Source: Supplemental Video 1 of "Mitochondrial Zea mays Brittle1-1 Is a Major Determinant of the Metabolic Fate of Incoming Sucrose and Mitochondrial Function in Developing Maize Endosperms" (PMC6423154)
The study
The authors work on Brittle1-1 (ZmBT1-1), a maize carrier protein linked to ADPglucose transport and starch synthesis in the endosperm. Earlier work reported it in both plastids and mitochondria. They make maize plants expressing altered versions of the protein to ask what it does in particular compartments.

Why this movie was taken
To check where one altered version goes. Leaves of a transgenic maize plant (HiII, otherwise wild type) express ΔTP-ZmBT1-1-GFP from the Ubi-1 promoter. This version lacks 24 N-terminal amino acids that potentially act as a plastid transit peptide. Confocal microscopy, single panel: green is GFP (488 nm excitation, 515/30 filter); red is emission above 650 nm. The paper does not say what red reports; in leaves it is probably chlorophyll autofluorescence. 30 frames; frame interval, duration and scale are not given.

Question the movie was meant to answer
How is the GFP signal distributed in the leaf cells, what size and shape is it, and does it move?

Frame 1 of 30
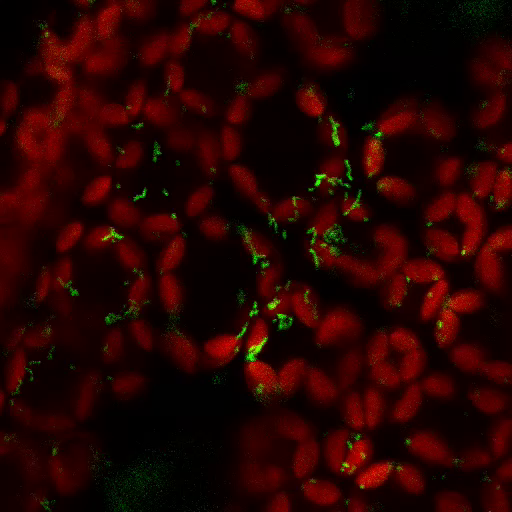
These are photosynthetic cells of a maize leaf, probably mesophyll, in which a large vacuole presses the cytoplasm into a thin layer under the wall. The chloroplasts, seen by what is probably chlorophyll autofluorescence, line that layer as ovals ringing dark, vacuole-filled interiors. BT1-1 belongs to the mitochondrial carrier family; in endosperm, it is known to sit in the plastid inner envelope and bring in ADP-glucose for starch synthesis. The experiment asks where the protein goes once its putative plastid transit peptide is gone, with GFP reporting its position.

At this moment the fusion protein neither outlines the chloroplasts nor fills them. It is concentrated in discrete dots, short rods and branching or clustered chains, most much narrower than a chloroplast, lying between chloroplasts, against their edges or apparently over them. That size and form, and the lack of an evident diffuse cytosolic signal, suggest mitochondria, which a carrier of this family could enter using internal targeting information. Without a mitochondrial marker, peroxisomes, other small compartments or protein aggregates remain possible. Where GFP overlaps a chloroplast, an organelle lying just above or below it would look the same as one attached. Signal varies between cells, partly because they lie at different depths. Later frames can test whether these bodies travel, as plant mitochondria typically do along actin.

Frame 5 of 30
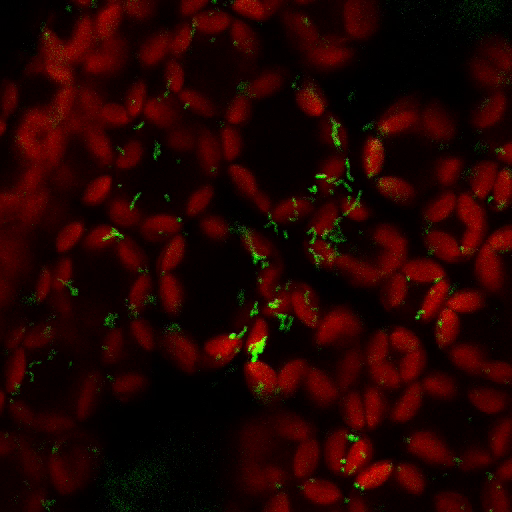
The GFP-labelled bodies move and change shape independently of the chloroplasts, which stay put, so this is not tissue drift. In one small cell, a body shifts across the space between chloroplasts early in the interval, then settles against the end of a chloroplast with little further movement. Nearby, a bent chain separates into a rod and a smaller cluster. This could be mitochondrial fission or simply touching organelles parting, and the frames cannot tell which. Elsewhere a bent rod straightens, and a net-like cluster rearranges, while several rods hardly move.

This mix of jumps and near-stillness resembles plant mitochondria. In Arabidopsis mesophyll they make long directed runs that need actin filaments, but beside chloroplasts they mostly wiggle over short distances without needing actin (PMC7935954). The local flexing here could therefore be wiggling, and only the longer shift hints at transport. Flexing rods make inert aggregates less likely and fit mitochondria better than the usually rounder peroxisomes. Independent travel also argues against these mobile bodies being parts of the chloroplast envelope. With no frame interval given, their speed cannot be estimated.

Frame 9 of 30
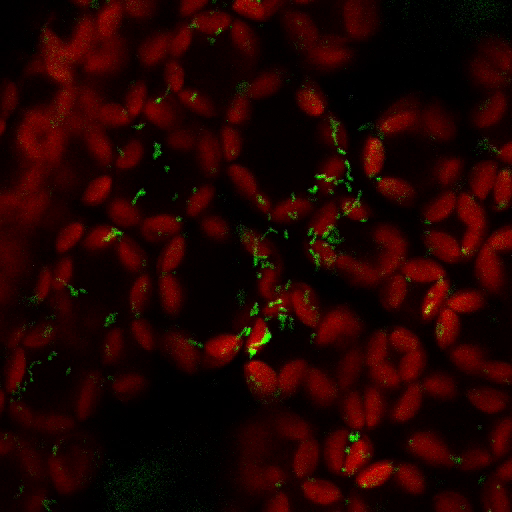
The labelled bodies keep remodelling while staying largely local, as mitochondria held or wiggling close to chloroplasts would. The brightest cluster, first compact against one end of a chloroplast, spreads over successive frames into a curved band along its flank, while the chloroplast holds its place. Nearby, a loop-like group opens into separate prongs, and an elongated patch beside the large vacuole becomes a branched rod with a dot beyond it. So even the dense clusters look like flexible organelles lying together rather than solid aggregates.

In a neighbouring cell, a single rod seems to part and rejoin. It first lengthens and forms a knob at one tip; as the rod draws back over a chloroplast, the knob is left behind as a separate dot. The dot holds for two frames, then the rod returns toward it and thickens at that end, and no separate dot remains. Mitochondrial fission followed by fusion would look like this, but so would two organelles touching, parting and meeting again, or a thin connection too dim to see; mixing of contents was not tested.

Signal in one small cell is now drawn out over a chloroplast, suggesting the earlier settling was only a pause. Chloroplast rims remain without a continuous GFP outline.

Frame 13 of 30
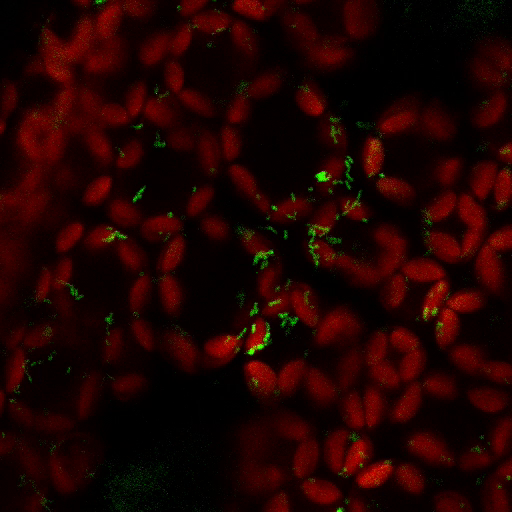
Two behaviours now coexist: the labelled organelles gather and disperse within a frame or two, yet many stay near the same chloroplasts. Beside the large vacuole, a drawn-out chain of rods keeps its form for several frames, then is replaced by one compact bright clump in a single step. A separate cluster just beside it shrinks to a small dot in that same step, so both probably fed the clump, while the adjacent chain holds its position. Transport along actin could gather them this quickly, although stacking in depth would also concentrate the GFP. The reverse happens in a neighbouring cell in the same step: a cluster that had kept its shape since the start comes apart, leaving a thinner, fainter group.

The bright group on one chloroplast's flank briefly extends toward a neighbouring cluster. The link is lost by the next frame, and the group again hugs the chloroplast as a narrow curved band. Such reversible contact suits mobile mitochondria, but contact is not proof of fusion. Nearby, a net rounds into a loop, then opens into short rods, again unlike a rigid aggregate.

Small dots elsewhere appear and vanish between frames, probably crossing the focal plane. The chloroplasts remain fixed, so these bodies move individually, by motors or by local wiggling, rather than with the tissue.

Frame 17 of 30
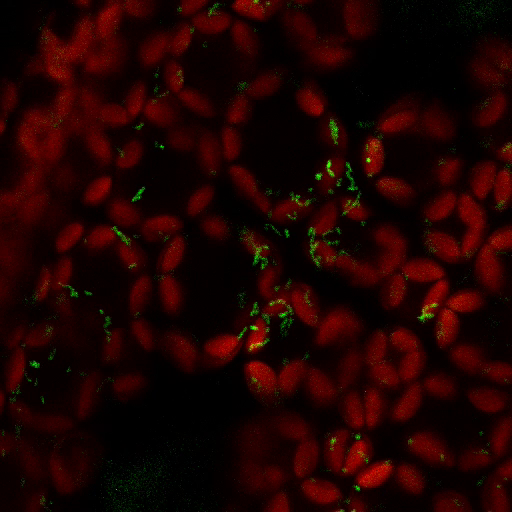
Crowded organelles now come apart at two sites. The compact clump beside the large vacuole disperses again, so the gathering was reversible. One step later it is drawn out into a rod-like band, and over the following frames this resolves into several short bodies scattered over and beside the same chloroplast. This supports mitochondria crowding together and dispersing, rather than a GFP aggregate, though fission of a longer mitochondrion could contribute. The adjacent chain bends but stays put, so bulk flow of cytoplasm is unlikely to be carrying everything along.

The brightest group, on another chloroplast's flank, splits: one part shifts to the chloroplast's tip, and a dot appears in the open space nearby. By the end the group has lost over 40% of its GFP signal, while the signal in the rest of the field falls only about 10%. That points to material leaving the group or the focal plane, beyond general bleaching.

In a neighbouring cell, a single dot gives the clearest directed travel so far: it moves from beside a chloroplast's end onto its tip, then along its face, about two-thirds of the chloroplast's length in four steps. Such progress suggests transport, probably by myosin on actin, although neither is labelled. Just above the clump's former site, a branched group draws into a compact spindle, so clustering and dispersal proceed side by side. The chloroplast envelopes still show no continuous GFP outline.

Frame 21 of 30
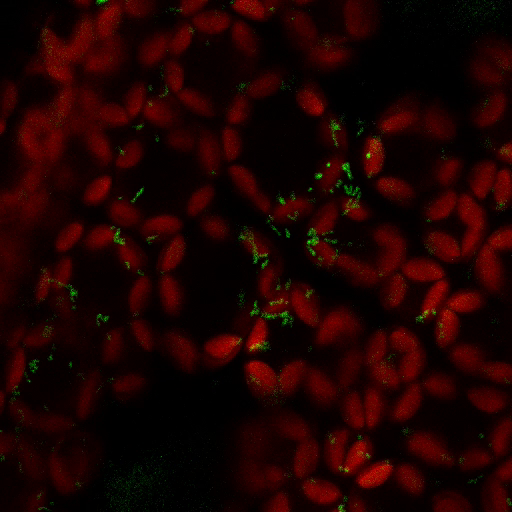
The labelled organelles switch between transport and holding, each on its own schedule, as expected for mitochondria handled one by one rather than swept along by streaming. Beside the large vacuole, a rod over one chloroplast compacts, shifts toward the next chloroplast and meets the spindle there, forming an almost continuous chain. The chain then shortens and dims, and a bright dot appears back over the first chloroplast. This may be fusion and fission, or contact followed by movement out of focus. A dot close to this route stays put throughout, so one stretch of cytoplasm holds both mobile and anchored bodies.

The dot followed earlier along a chloroplast face slows, then stops for the last two steps, perhaps held there. In another cell, a group spreads from a chloroplast's end, rounds into a clump just off it, then stretches back along its edge. Elsewhere, two clusters at one chloroplast become bridged by a line of rods along its flank, while a separate rod over its face hardly moves. In C3 leaves, such closeness is thought to aid photorespiratory exchange. Maize is a C4 grass, in which most photorespiratory genes are expressed mainly in the bundle sheath (PMC4867894), so that role is doubtful if these are mesophyll cells.

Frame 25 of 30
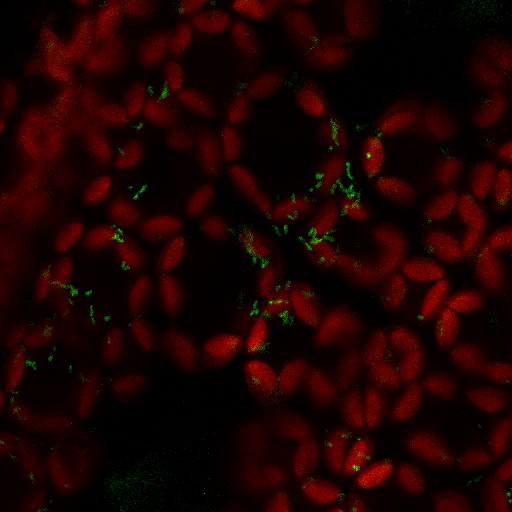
The labelled organelles crowd at one site and part at another, while staying close to the same chloroplasts. Beside the large vacuole, the lower rods of the chain gather with the group over the next chloroplast into one crowded, branched band, while the chain's upper part thins to a single rod. Along another chloroplast's flank, most of the rod bridging two clusters vanishes in a single step. The clusters then remain separate, and a rod over the same chloroplast keeps its place throughout. Fission and retraction could break the bridge, but so could the rod leaving focus. In the neighbouring small cell, a net at a chloroplast's end opens into prongs, then regathers as a compact branched group.

Elsewhere, a spread-out group rounds into one bright dot just off a chloroplast's tip, holds for a step, then shrinks and dims against the tip. In another cell, a clump gives way to two bodies that touch again, then part as a rod and a dot; the rod swings upright and straightens. The bright dot that had reappeared over the chloroplast beside the large vacuole is gone one frame later. A fainter dot appears at the same moment about half a chloroplast length away, near the group on the next chloroplast, so the dot may have moved back or left focus. The dot that earlier travelled along a chloroplast face now keeps its place to within a few percent of that chloroplast's length, as a tethered or stalled organelle would.

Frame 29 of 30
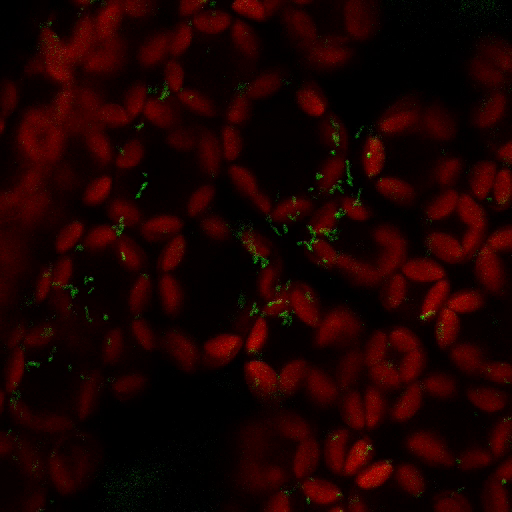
The labelled organelles break up a crowded group while their neighbours stay anchored, so release from a shared site appears to be local. Beside the large vacuole, the branched chain running onto a chloroplast comes apart. Its upper part becomes an isolated straight rod that then holds still. Its lower part is briefly drawn into a thin thread toward the group on the next chloroplast, then shortens within a frame into a clump between the two chloroplasts, leaving a slim rod behind. Pulling along actin followed by release would explain this, but fission is not proven.

The stationary dot over the nearby chloroplast still has not moved, consistent with a long tether. At another chloroplast's tip, signal fades from view, then returns as a short rod, so disappearance here probably reflects movement through focus.

Overall, the shape and stop-and-go movement fit mitochondria, with no chloroplast outline visible. A mitochondrial marker would be needed to confirm identity, and transport activity remains untested here.

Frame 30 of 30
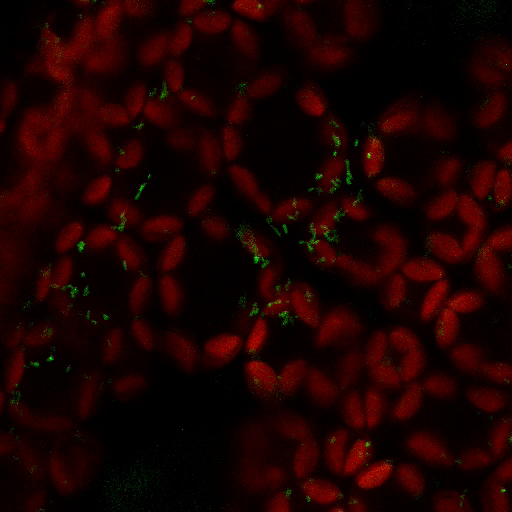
The labelled organelles are still remodelling in the last step, each on its own schedule, as expected if mitochondria are moved and held individually. In one cell, a kinked rod and the dot beyond it line up as a thinner, nearly continuous straight rod. This could be stretching along a track, end-to-end contact or fusion. In the cell below, a small cluster shrinks to a dot while the short rod beside it thickens, so material may have passed between them, though a tilt through focus would look similar. A short rod slides along a chloroplast toward its edge, and the dim patch between two chloroplasts becomes a brighter clump.

The long-stationary dot holds its place, whereas signal at another chloroplast's tip disappears. Chloroplasts remain fixed and without a GFP outline. The movie therefore supports a mobile, probably mitochondrial location for ΔTP-ZmBT1-1-GFP, but faint envelope signal cannot be excluded.

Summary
In these leaf cells, large vacuoles confine the cytoplasm to a thin layer, where chloroplasts stay fixed while smaller GFP-labelled organelles move between and over them. ΔTP-ZmBT1-1-GFP marks dots, rods and branched groups from frame 1, without outlining chloroplasts. Times are frame numbers, as the interval is unknown.

Over frames 1-9, rods flexed, one rod shed and rejoined a dot at its tip, and the brightest group spread along a chloroplast's flank. Over frames 9-17, a chain beside a vacuole gathered into a clump and dispersed again, the brightest group began to break up, and one dot advanced along a chloroplast. That dot stopped by frame 20 and held its place to frame 30, while nearby groups joined, separated and left view. Other groups kept roughly the same positions throughout while changing shape.

This stop-and-go behaviour fits mitochondria. In Arabidopsis mesophyll, their long directed runs need actin, whereas short wiggling beside chloroplasts does not (PMC7935954), so only the longer shifts here hint at motors. Motors, tracks and tethers are not labelled, and fission or fusion cannot be separated from contact or focus changes. Total GFP signal also falls by about half and the chloroplast signal by about a quarter, probably through bleaching, so late losses of faint bodies need not mean movement.

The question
The movie answers distribution, shape and movement clearly, but size only relative to chloroplasts. Throughout, GFP lies in discrete bodies in the peripheral cytoplasm, often beside or over chloroplasts, with no evident diffuse cytosolic pool or chloroplast outline (frames 1, 17, 30). Single dots are about a fifth of a chloroplast's length across; rods are about a third of its width and from a third to most of its length, and clusters can approach its length. They move: a group disperses from a chloroplast's flank (frames 13-25), and a dot travels about two-thirds of a chloroplast length in four steps, then stops (frames 13-30). Speed cannot be measured.

The study's companion movie of MitTPr-GFP, whose name suggests GFP carrying only a mitochondrial targeting sequence, shows the same kind of dots, flexing rods and branched groups, at a similar length relative to chloroplasts. This makes mitochondria the most likely identity, though no second marker is imaged in the same cell. In sharply focused chloroplasts free of overlapping bodies, GFP-channel signal does not rise at the edge, so any envelope pool is faint, but it is not excluded. Transport activity is not tested.

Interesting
1. A dot travelled along a chloroplast, then stayed over it to frame 30 while organelles nearby moved. It may be tethered, or simply stalled above or below the chloroplast. Confidence is high for the pause, low for a tether. Z-stacks, actin disruption and electron microscopy of contacts would test this.

2. The brightest group, on one chloroplast's flank, kept about half its frame 9 signal at frame 17 and about a twentieth by frame 30; the rest of the field kept about three-quarters, then just under half. Bleaching therefore explains part of the loss but not all. Local release fits, since pieces visibly separate at frames 14-15, but so does loss of focus. The extra loss is certain, its cause is not. Fast volume imaging and photoactivatable mitochondrial GFP could follow the material.

3. Some cells with sharply focused chloroplasts show few labelled bodies. Expression, mitochondrial abundance or cell type (mesophyll versus bundle sheath) might differ, but a thin optical section could miss organelles. Confidence is low. Full-depth stacks with a mitochondrial dye and cell-type markers would separate these.

